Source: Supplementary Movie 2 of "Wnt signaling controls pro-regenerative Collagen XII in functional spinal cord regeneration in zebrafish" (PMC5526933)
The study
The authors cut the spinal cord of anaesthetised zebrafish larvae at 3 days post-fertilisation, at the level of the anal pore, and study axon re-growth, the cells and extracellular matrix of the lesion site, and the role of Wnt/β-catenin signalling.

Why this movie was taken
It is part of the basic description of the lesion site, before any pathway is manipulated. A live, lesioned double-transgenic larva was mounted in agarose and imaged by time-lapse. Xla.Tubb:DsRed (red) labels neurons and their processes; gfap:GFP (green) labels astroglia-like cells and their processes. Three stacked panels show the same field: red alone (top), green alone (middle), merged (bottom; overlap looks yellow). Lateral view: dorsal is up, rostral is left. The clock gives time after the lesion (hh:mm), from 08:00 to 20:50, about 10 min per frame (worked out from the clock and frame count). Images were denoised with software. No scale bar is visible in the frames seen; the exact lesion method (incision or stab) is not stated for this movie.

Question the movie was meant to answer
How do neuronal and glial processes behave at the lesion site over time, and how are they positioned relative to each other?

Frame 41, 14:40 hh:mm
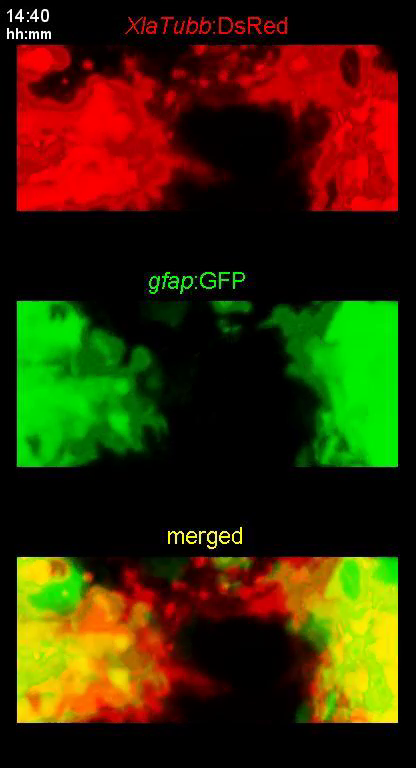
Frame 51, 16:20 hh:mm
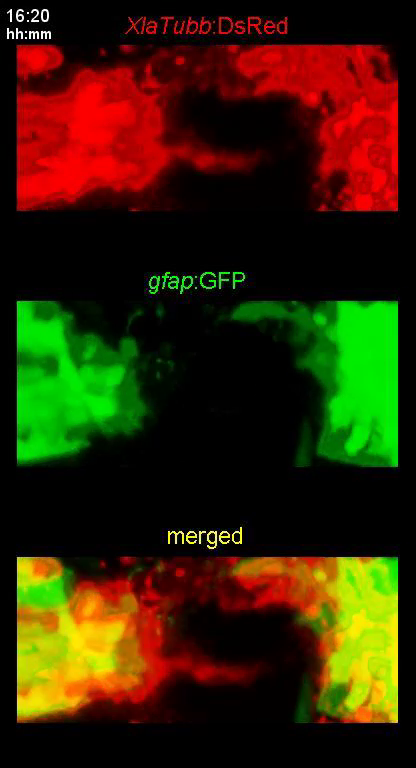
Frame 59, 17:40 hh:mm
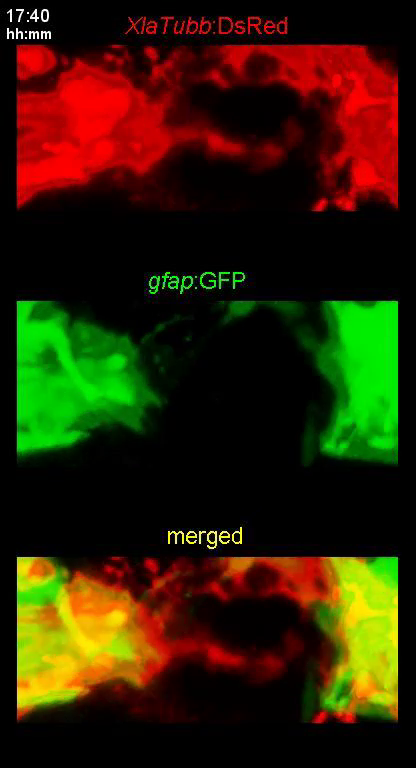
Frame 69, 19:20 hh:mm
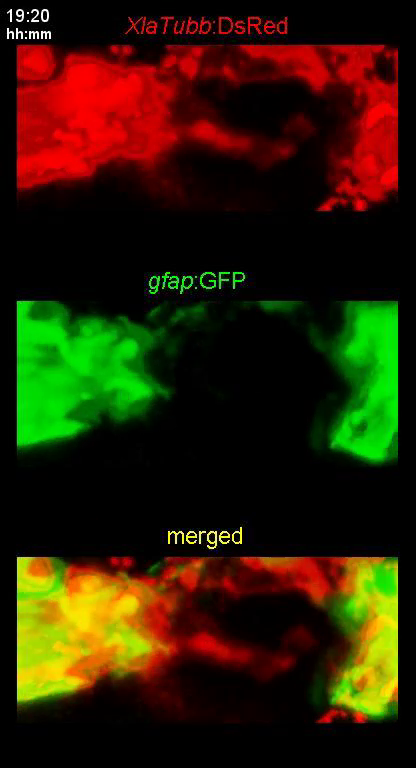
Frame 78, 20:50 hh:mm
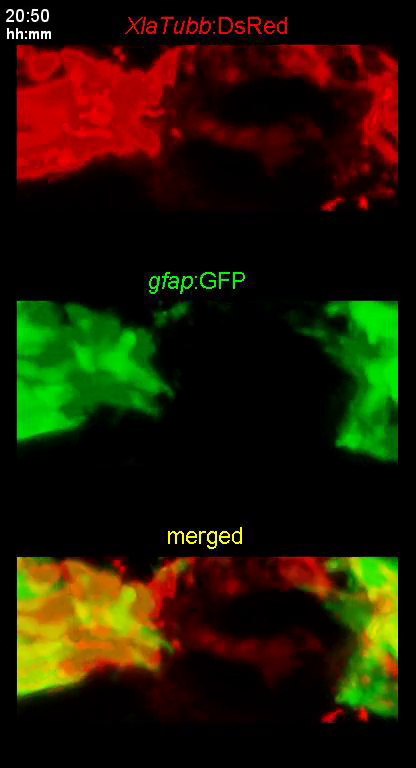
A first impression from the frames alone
A dim GFP-only strip stands apart from the caudal stump near where the axons are heading. Seen: from about 15:20 to 19:20 a narrow, dim, near-vertical GFP strip lies slightly rostral to the bright caudal glia, with a dark interval between them and little or no DsRed over it. It lies close to the space arrowed at 18:30, where the bundle gains little ground. The notes do not describe it. Inference: it could be a glial process or basal surface left behind as the stump recedes, a detached glial cell, or non-glial tissue with background signal. If glial, the glia-free stretch ends short of the caudal stump, and the axons may first meet this strip rather than the stump.

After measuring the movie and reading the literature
Faint glial-marker ribbon beside the cut cord
In one zebrafish larva a faint green ribbon appears for several hours beside the tail-side cut end of the spinal cord, but its identity and depth are untested, nerve processes fill the gap behind it, and in the flat view the regrowing axons pass above most of it.

What cannot be tested comes first: this is one projected view of one larva, so depth, autofluorescence and whether the strip is glia at all remain unknown.

After the cord is cut, axons cross the gap between two stumps largely without glia. The first reader saw a dim green strip standing off the tail-side stump. It is there. One detector finds a continuous second GFP ridge in 25 of 25 frames from 45 to 69, against 0 of 35 earlier frames at the same stump and 0 of 25 at the head-side stump. It is weak, carries little DsRed, and is shaped unlike the stump edge, which argues against noise, bleed-through or a ghost.

Parts of the description change. The strip is already at the lower field edge by 13:50-14:30, while ventral tissue moves up into view, so some of its growth is shift. The interval behind it is dark only in green: it holds red nerve processes and some GFP. In a few rows the green does fall to near zero, which favours separation. Later the strip curves into the stump's dim collar and is lost as a clear ridge from about frame 74, with one later frame still passing.

The suggested consequence, that axons meet the strip before the stump, is not supported in projection. In 8 of 8 frames from 60 to 67 the axon tip lies above the ridge's upper end, and the bundle stays 11-22 pixels away.

The best explanation, inferred at about 45%, is a thin glial edge or process of the ventral caudal stump. Its step-by-step movements follow the caudal margin (0.59) better than the rostral one (0.27). Against this, its net travel of 16.9 pixels matches the caudal margin (16.4) and the rostral margin (17.9) alike, so whole-field shift could explain it. The chief rival, about 35%, is weakly fluorescent tissue outside the cord: Movie 1 shows such an object in 79 of 92 frames. The strip itself repeats in 0 of 1 comparable movie, a weak test because line and view differ.

The paper does not describe the strip but reports pure glial fascicles (27-30% live) and marks examples. A reviewer noted that cytoplasmic GFP can miss thin glial processes. The nearest other study opened shows long-axis glial processes entering larval lesions by 24 h. What is left as new is one transient, transverse, unidentified strip. It does not alter the paper's conclusion.

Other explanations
(a) Non-cord tissue with weak reporter or background signal (skin, septum edge, phagocyte): about 35%. For: such an off-cord, EGFP-dominant object is present in 79/92 frames of Movie 1, visibly forked early on; the strip enters from the ventral field edge, is straight, and its net travel matches the whole field. Against: later merging with the stump collar; Movie 1 uses another line and view.
(b) Detached glial cell or fragment: about 10%. For: near-zero valley at some rows. Against: no rounded body, merging upper end.
(c) Another depth of the same stump, or out-of-focus light, as sole cause: about 7%. For: smooth, dim, depth unknown. Against: a distinct second peak in 25/25 frames.
(d) Denoising, compression, ghost or bleed-through: about 3%. Against: 25/25 frames, absent from the rostral stump by the same test (0/25), low red, shape differs from the margin.

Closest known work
Nearest: PMC5526933 (opened, source): pure glial processes or fascicles at the stumps. Left as new: only one transient, transverse, ventral GFP strip in one larva.
PMC6491705 (opened): gfap:EGFP larvae at 24 h, glial processes span the lesion in 7/10 and partly enter in 2/10. Differs: fixed, long-axis bridges, argues glia support axons.
PMC3025934 (opened; adult newt): GFAP+ processes with axons ahead of the stump, which 'do not form a glia limitans'; suggests meningeal cells may make a transient basal lamina. No live strip.
PMC6190867 (opened; review): radial glia cover the cord surface; a lead for a surface sheet only, uninjured.

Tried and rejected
Rejected: red bleed-through, stump ghost, saturation halo. My earlier support from 'moves with the stump' was weakened: the rostral margin travels as far (+17.9 px). My earlier 'nearly all frames' is replaced by 25/25 with controls. Registration gave different shifts by region, and saturated regions lock to the panel frame, so no drift correction was applied. The first tip search was unreliable and replaced; the bundle mask breaks from frame 68, so those distances are not used. The frame 13 flash and drawn arrows were discounted. In Movie 1 faint streaks at the caudal edge overlapped red and are not counted as repeats.

